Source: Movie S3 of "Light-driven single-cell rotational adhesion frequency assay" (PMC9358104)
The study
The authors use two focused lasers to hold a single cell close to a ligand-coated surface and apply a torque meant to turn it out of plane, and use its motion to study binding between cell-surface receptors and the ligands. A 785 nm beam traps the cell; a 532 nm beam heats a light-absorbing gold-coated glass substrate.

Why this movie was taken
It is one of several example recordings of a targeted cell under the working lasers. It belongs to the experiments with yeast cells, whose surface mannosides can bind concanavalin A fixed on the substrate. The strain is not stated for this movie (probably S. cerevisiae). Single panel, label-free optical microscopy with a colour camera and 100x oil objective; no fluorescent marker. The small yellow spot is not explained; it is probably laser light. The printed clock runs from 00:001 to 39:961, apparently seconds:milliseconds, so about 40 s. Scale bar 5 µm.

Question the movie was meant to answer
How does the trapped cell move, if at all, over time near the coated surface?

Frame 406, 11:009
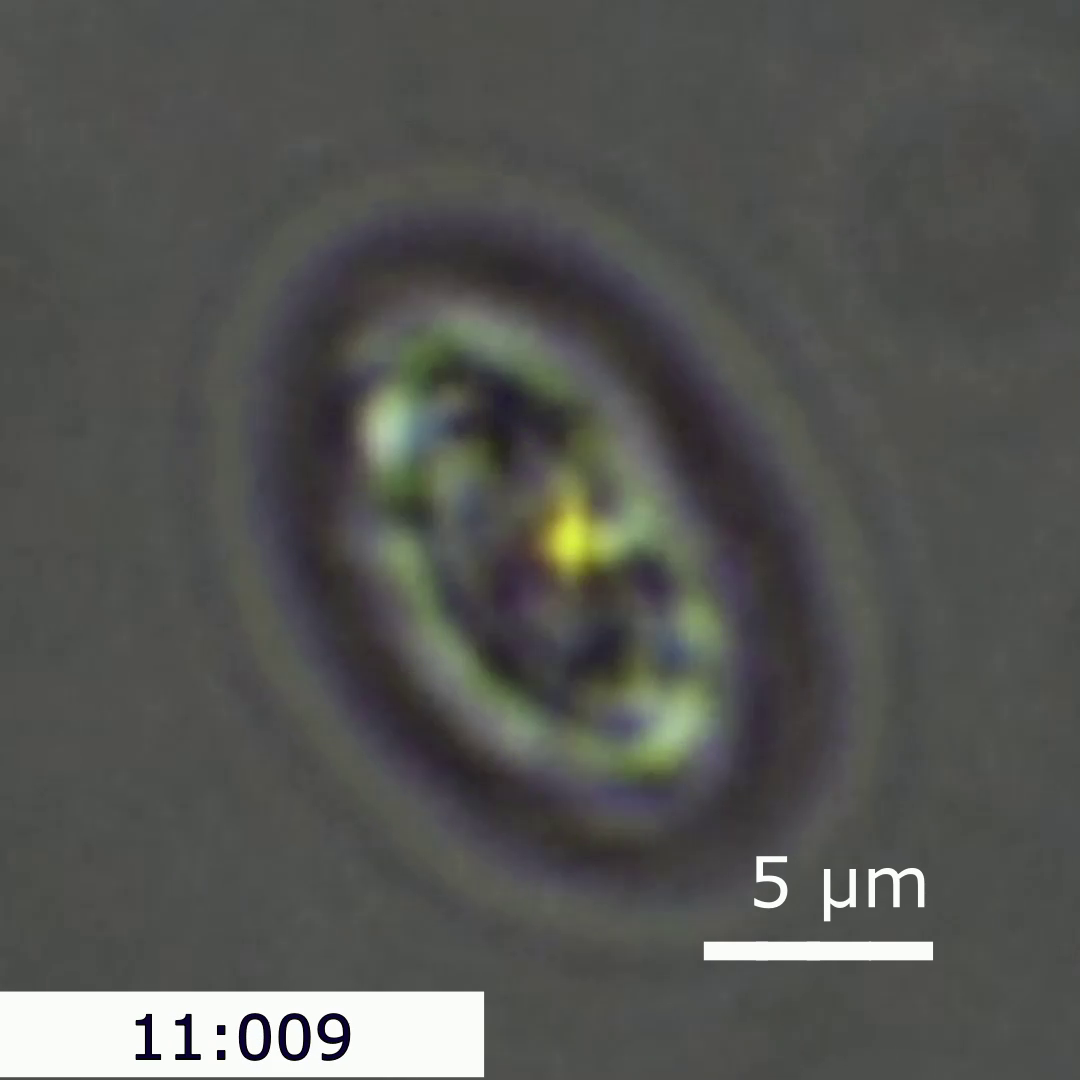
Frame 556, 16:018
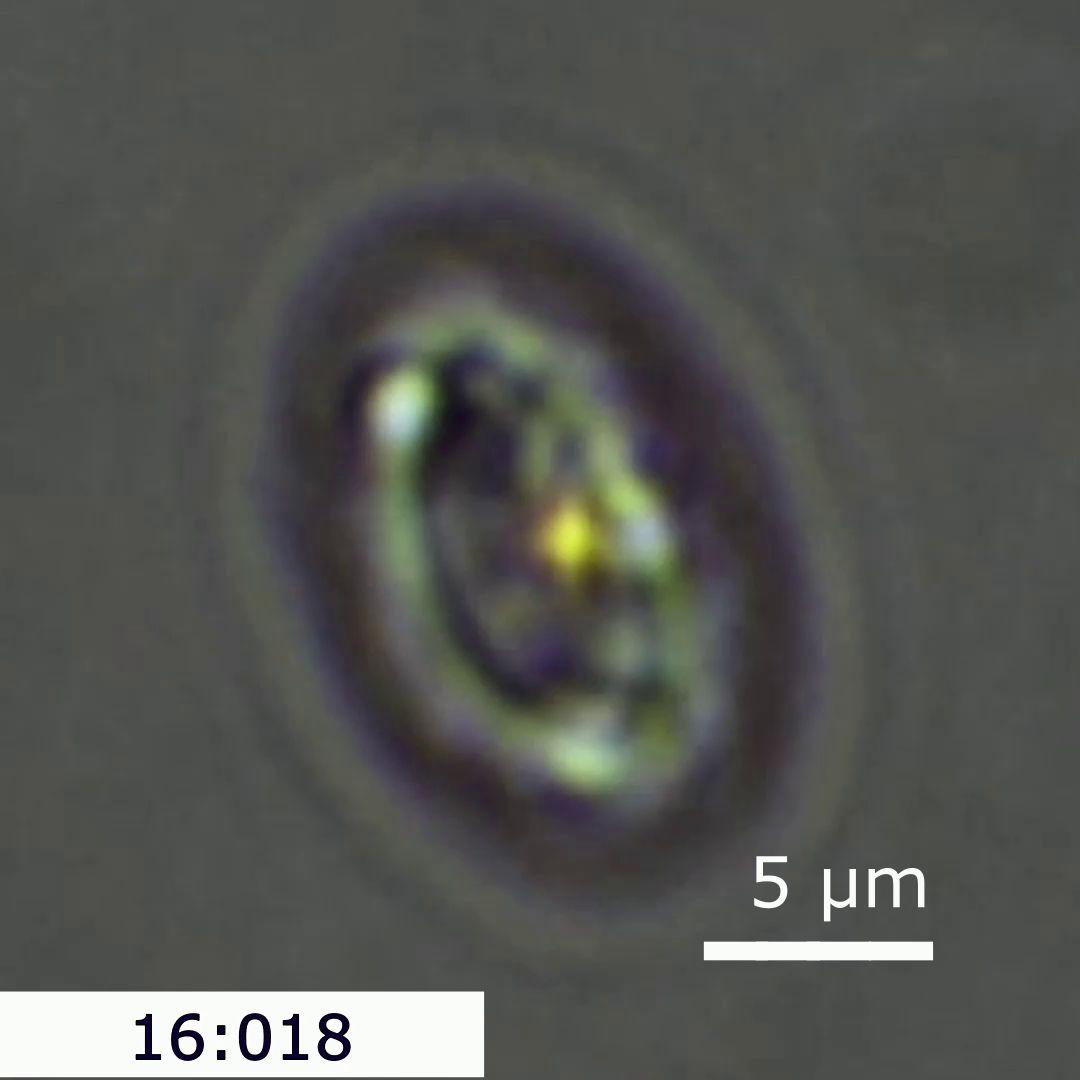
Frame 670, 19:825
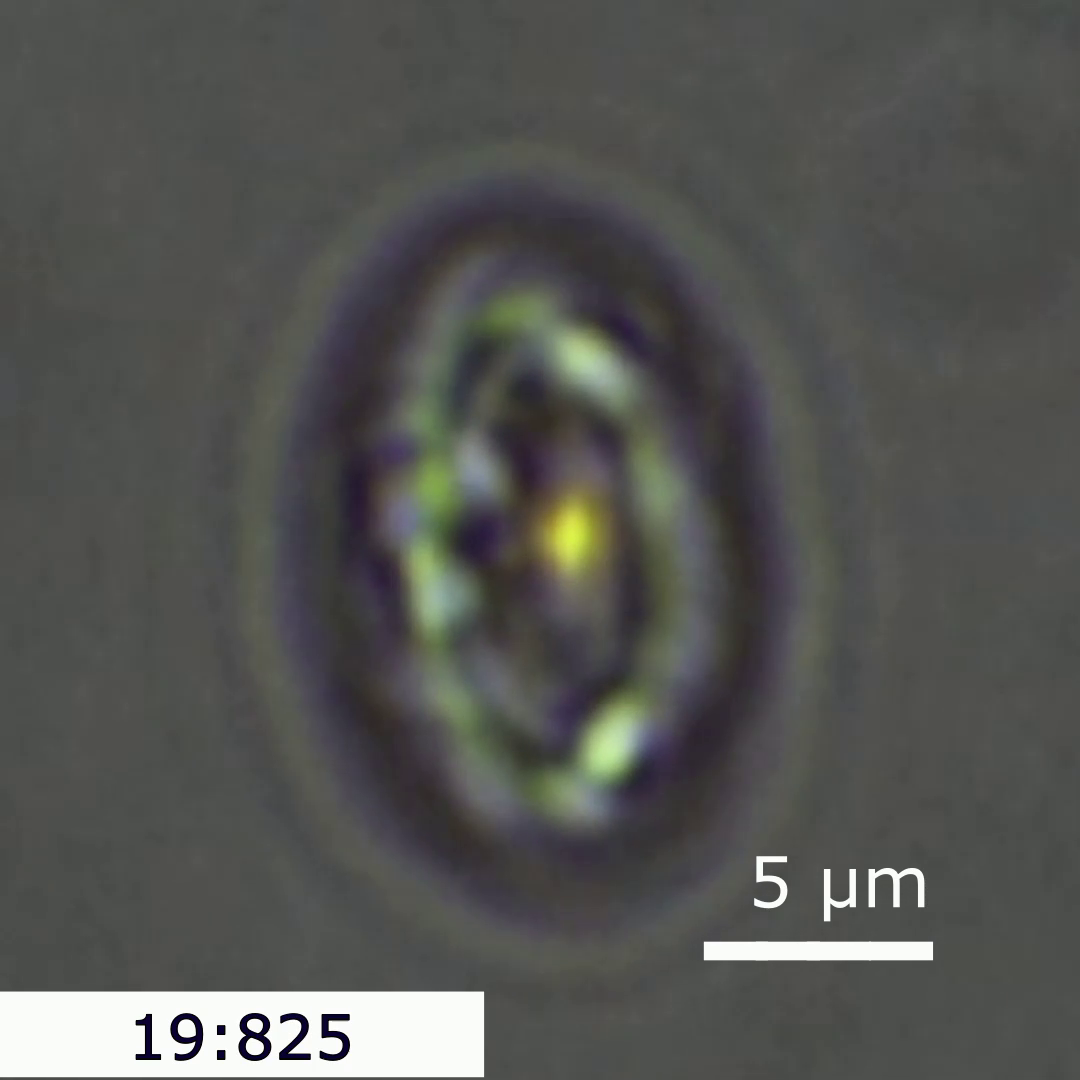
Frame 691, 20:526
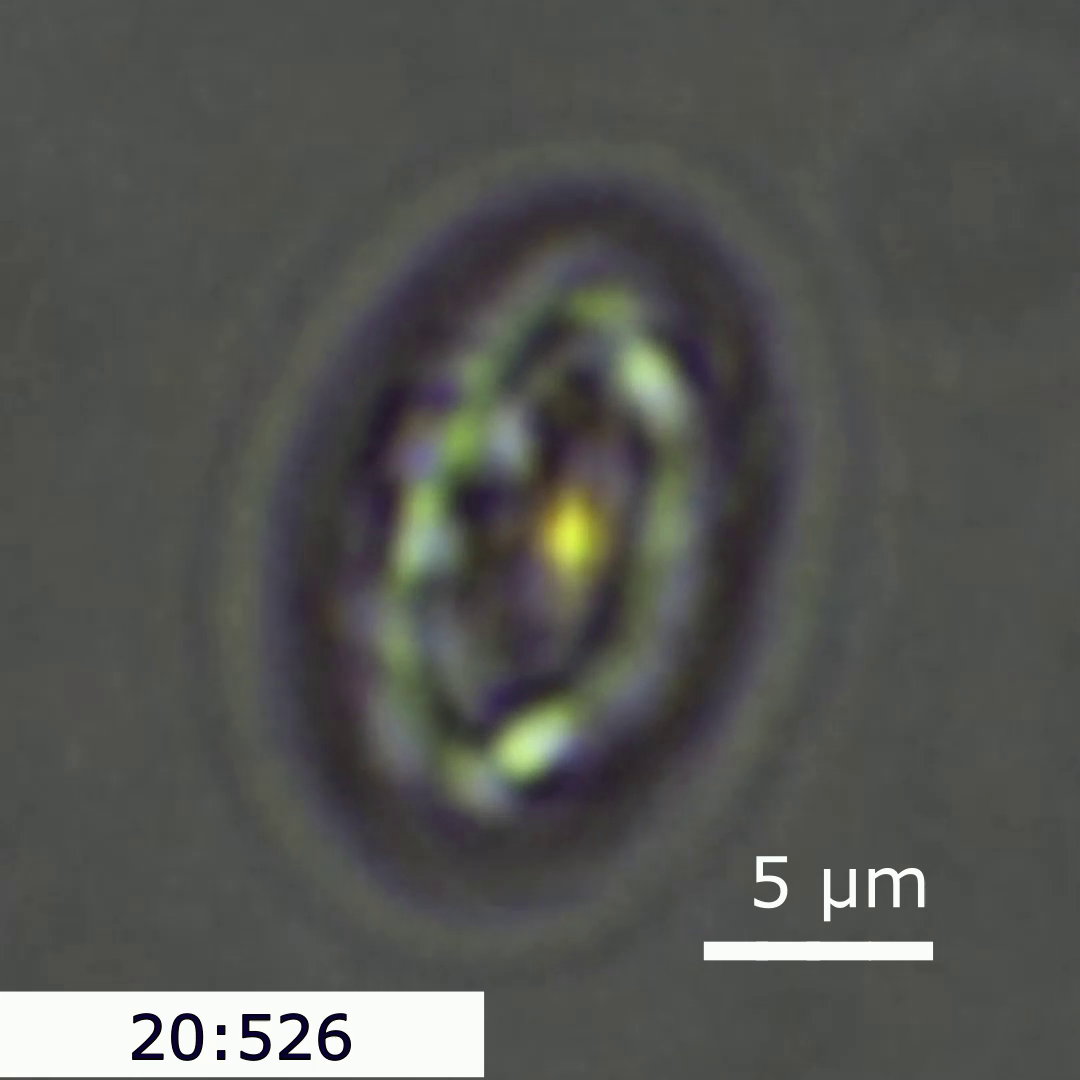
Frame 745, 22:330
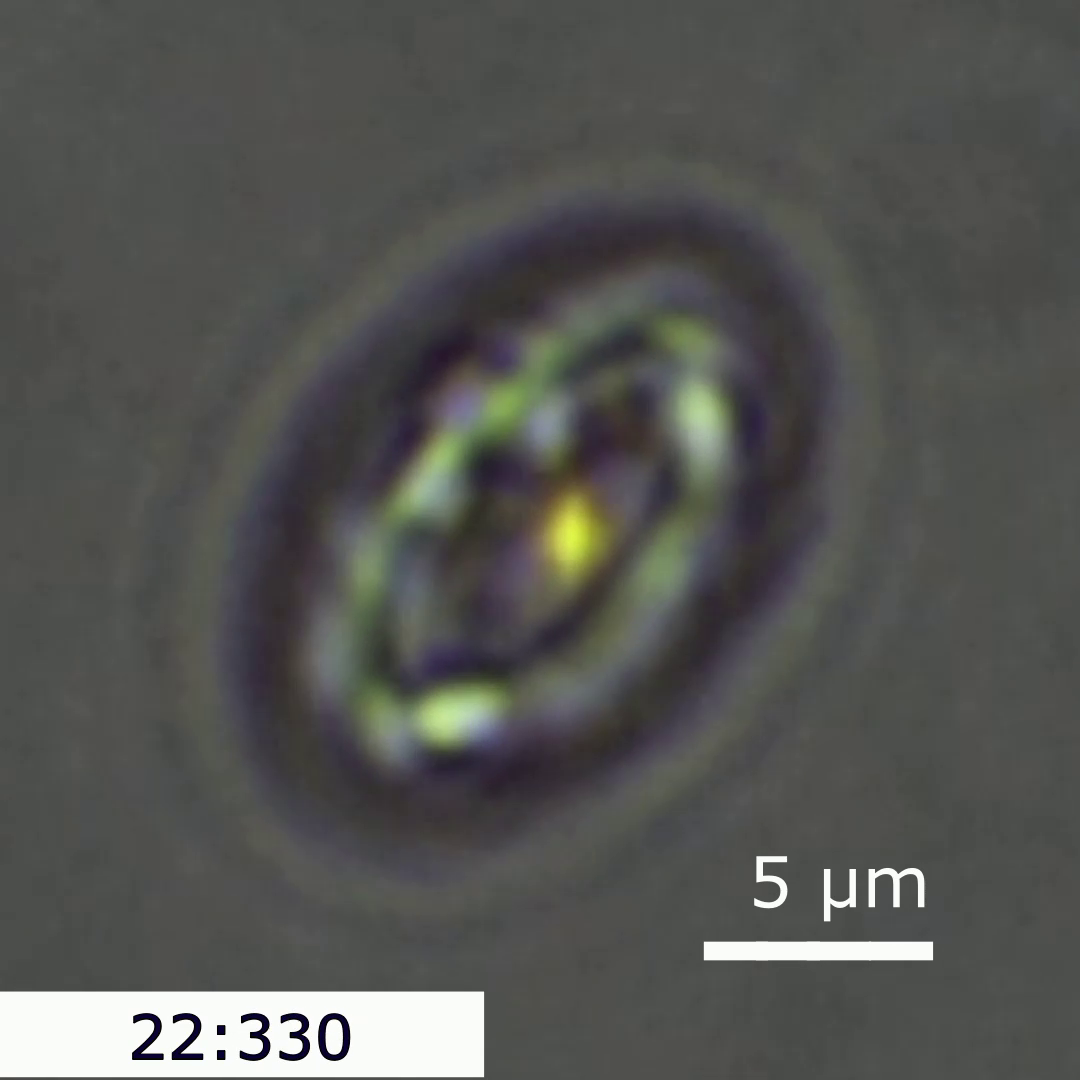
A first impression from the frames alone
Long holds recur at roll faces where the cell had already hesitated, so arrest angles may be few rather than random. Seen: the third long hold (from 32:0) shows a small granule on one side of the spot, a bright flank body on the other and a bright body at the lower pole. After allowing for the different in-plane tilt, this closely resembles the view at 10:208, just after the brief halt near 9:9-10:1; the halt near 7:6 was at nearly the same face. The first long hold's face had a hesitation near 17:3, and the second's had hesitations near 14:1 and 16:7. Inference: each of the three longest holds was preceded by short catches at about the same face. That weakens the reading that bonds form by chance anywhere on the coat. It points to a few special roll angles, set either by stickier wall patches or by shape-dependent minima about a quarter- or half-turn apart, with something else deciding whether a catch becomes a hold.

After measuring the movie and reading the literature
Do a yeast cell's long stops reuse faces?
In one laser-spun yeast cell on a lectin-coated surface, two of the three longest stops came within 20 degrees of a face where it had briefly halted before, but the third long stop fitted only loosely, a one-second stop had no earlier partner, and so few events could be chance.

What the claim needs and lacks comes first: more ConA cells, a lectin map, a bare-surface roll of the same cell and a geometric roll angle. None can be had from these movies, so the cause is untested and everything below concerns one cell.

The cell in Movie S3 rolls about its long axis at 1.4 turns per second, catching now and then on a lectin-coated surface before sticking until the film ends. The claim is that its three long holds fall on faces where it had already hesitated, so special angles exist.

I gave every frame a roll angle by matching derotated images to a cyclic template. The kept frames sample the source unevenly, which makes apparent speed alternate 1:2. After correction, rolling is steady at 33 ± 3.6 degrees per image and nine arrests stand out.

Two of the three long holds do repeat an earlier face within 20 degrees. Hold 1, at 30 degrees, followed a halt at 16. Hold 2, at 188, followed a halt at 202 and a weak slowing at 186. Template-free image correlations agree, at 0.92 to 0.98. Hold 3, at 98, does not meet the limit: its supposed halts were at 77 and 59, the latter closer to hold 1, and the matching view at 10.2 seconds came after rolling resumed. A 0.9-second stop at 302 has no precursor, making it two of four.

Chance is not excluded. The three-hold test gives p = 0.065; a selected variant gives 0.03; adding the 302-degree stop gives 0.79. All nine arrests cluster no more than random angles (p = 0.46), and half- or quarter-turn symmetry is not significant. Nine events give little power either way.

The method can see angle preference: in S6, five of six pauses lie at 313 to 352 degrees, with one at 225. S6 is cited for another ligand pair, chitin and WGA. S4 shows no pauses in about 37 turns. S5 appears to be the same recording as S3, so no independent ConA cell was available.

Fig. 3b plots these stops without angles, and the paper treats mannosides as uniform while reporting specific orientations for chitin. The nearest known work, PMC5349612, mapped recurring sticky faces on 30 rolling leukaemia cells by very similar tracking. What is left as new is a set of nine angles from one yeast cell.

My conclusion: the observation holds for two of three long holds, and the inference to special angles is undecided. Sparse random bonding is the likeliest reading, then sticky patches, then shape minima.

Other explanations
(1) A few stickier wall patches (about 25%). For: 2 of 3 long holds repeat faces to within 14°; 5 of 6 pauses in S6 share one range; patches are published for rolling leukaemia cells. Against: 302° stop without precursor, hold 3 offset 21-39°, pooled p = 0.46. Untested: no lectin map.

(2) Shape or trap minima a half or quarter turn apart (about 15%, may combine with 1). For: the four main stops are 68-114° apart. Against: p = 0.38 (two-fold) and 0.18 (four-fold), and no halt in the first 10 turns. Untested: the angle scale was set to make mean free-roll speed flat, so smooth shape-locked speed changes are hidden. S4 never pauses but its step varies 26.5-44.5° (5th-95th percentile), not corrected for frame spacing.

(3) Timing or display artefact (excluded for the clear halts). Uneven spacing makes false slow steps of 23-35°, not near-zero steps. Stopped pairs still differ by 1.5-2.7 and holds by about 1.2-1.5, against 0.0-0.1 for duplicated images in S1 (differently sampled pixels). The one-interval slowing at 16.7 s is the least secure.

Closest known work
Nearest: PMC5349612 (opened, matching passages). HL-60 leukaemia cells rolling on P-selectin. Same: roll angle from internal marks, dwell time stacked on angle, longer contacts recurring at the same faces, patches averaging a quarter of the circumference. Differs: 30 cells, flow-driven, supported by molecular footprints.

PMC9358104 (source, opened): orientation-specific long adhesion for chitin on WGA; no angles on ConA.

PMC7389267 (opened, passages): AFM maps of WGA adhesion at yeast bud scars; no rolling.

PMC8457840, PMC4989244 (abstract openings only): yeast flocculin nanodomains induced by force or shear.
PMC9882580 (abstract opening only): optothermal rotation review.

Left as new: only roll angles for nine arrests of one yeast cell on ConA, with 2 of 3 long holds near an earlier halt. The idea and the method are known.

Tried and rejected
Raw frame difference as a hesitation detector: rejected (1:2 spacing). Uniform 0.1 s timing: rejected (residual 17° against 7°). Half- or quarter-turn symmetry: not significant. S5 as a repeat: apparently the same recording. S2 as control: no rolling. Independent geometric angle from template kymographs: not obtained. S6 caveats: only 72% of frames segmented cleanly, the rest interpolated; one brief pause at 225° lies off the main face, and the template angle also slows near 220° on other turns, which may be a template effect.

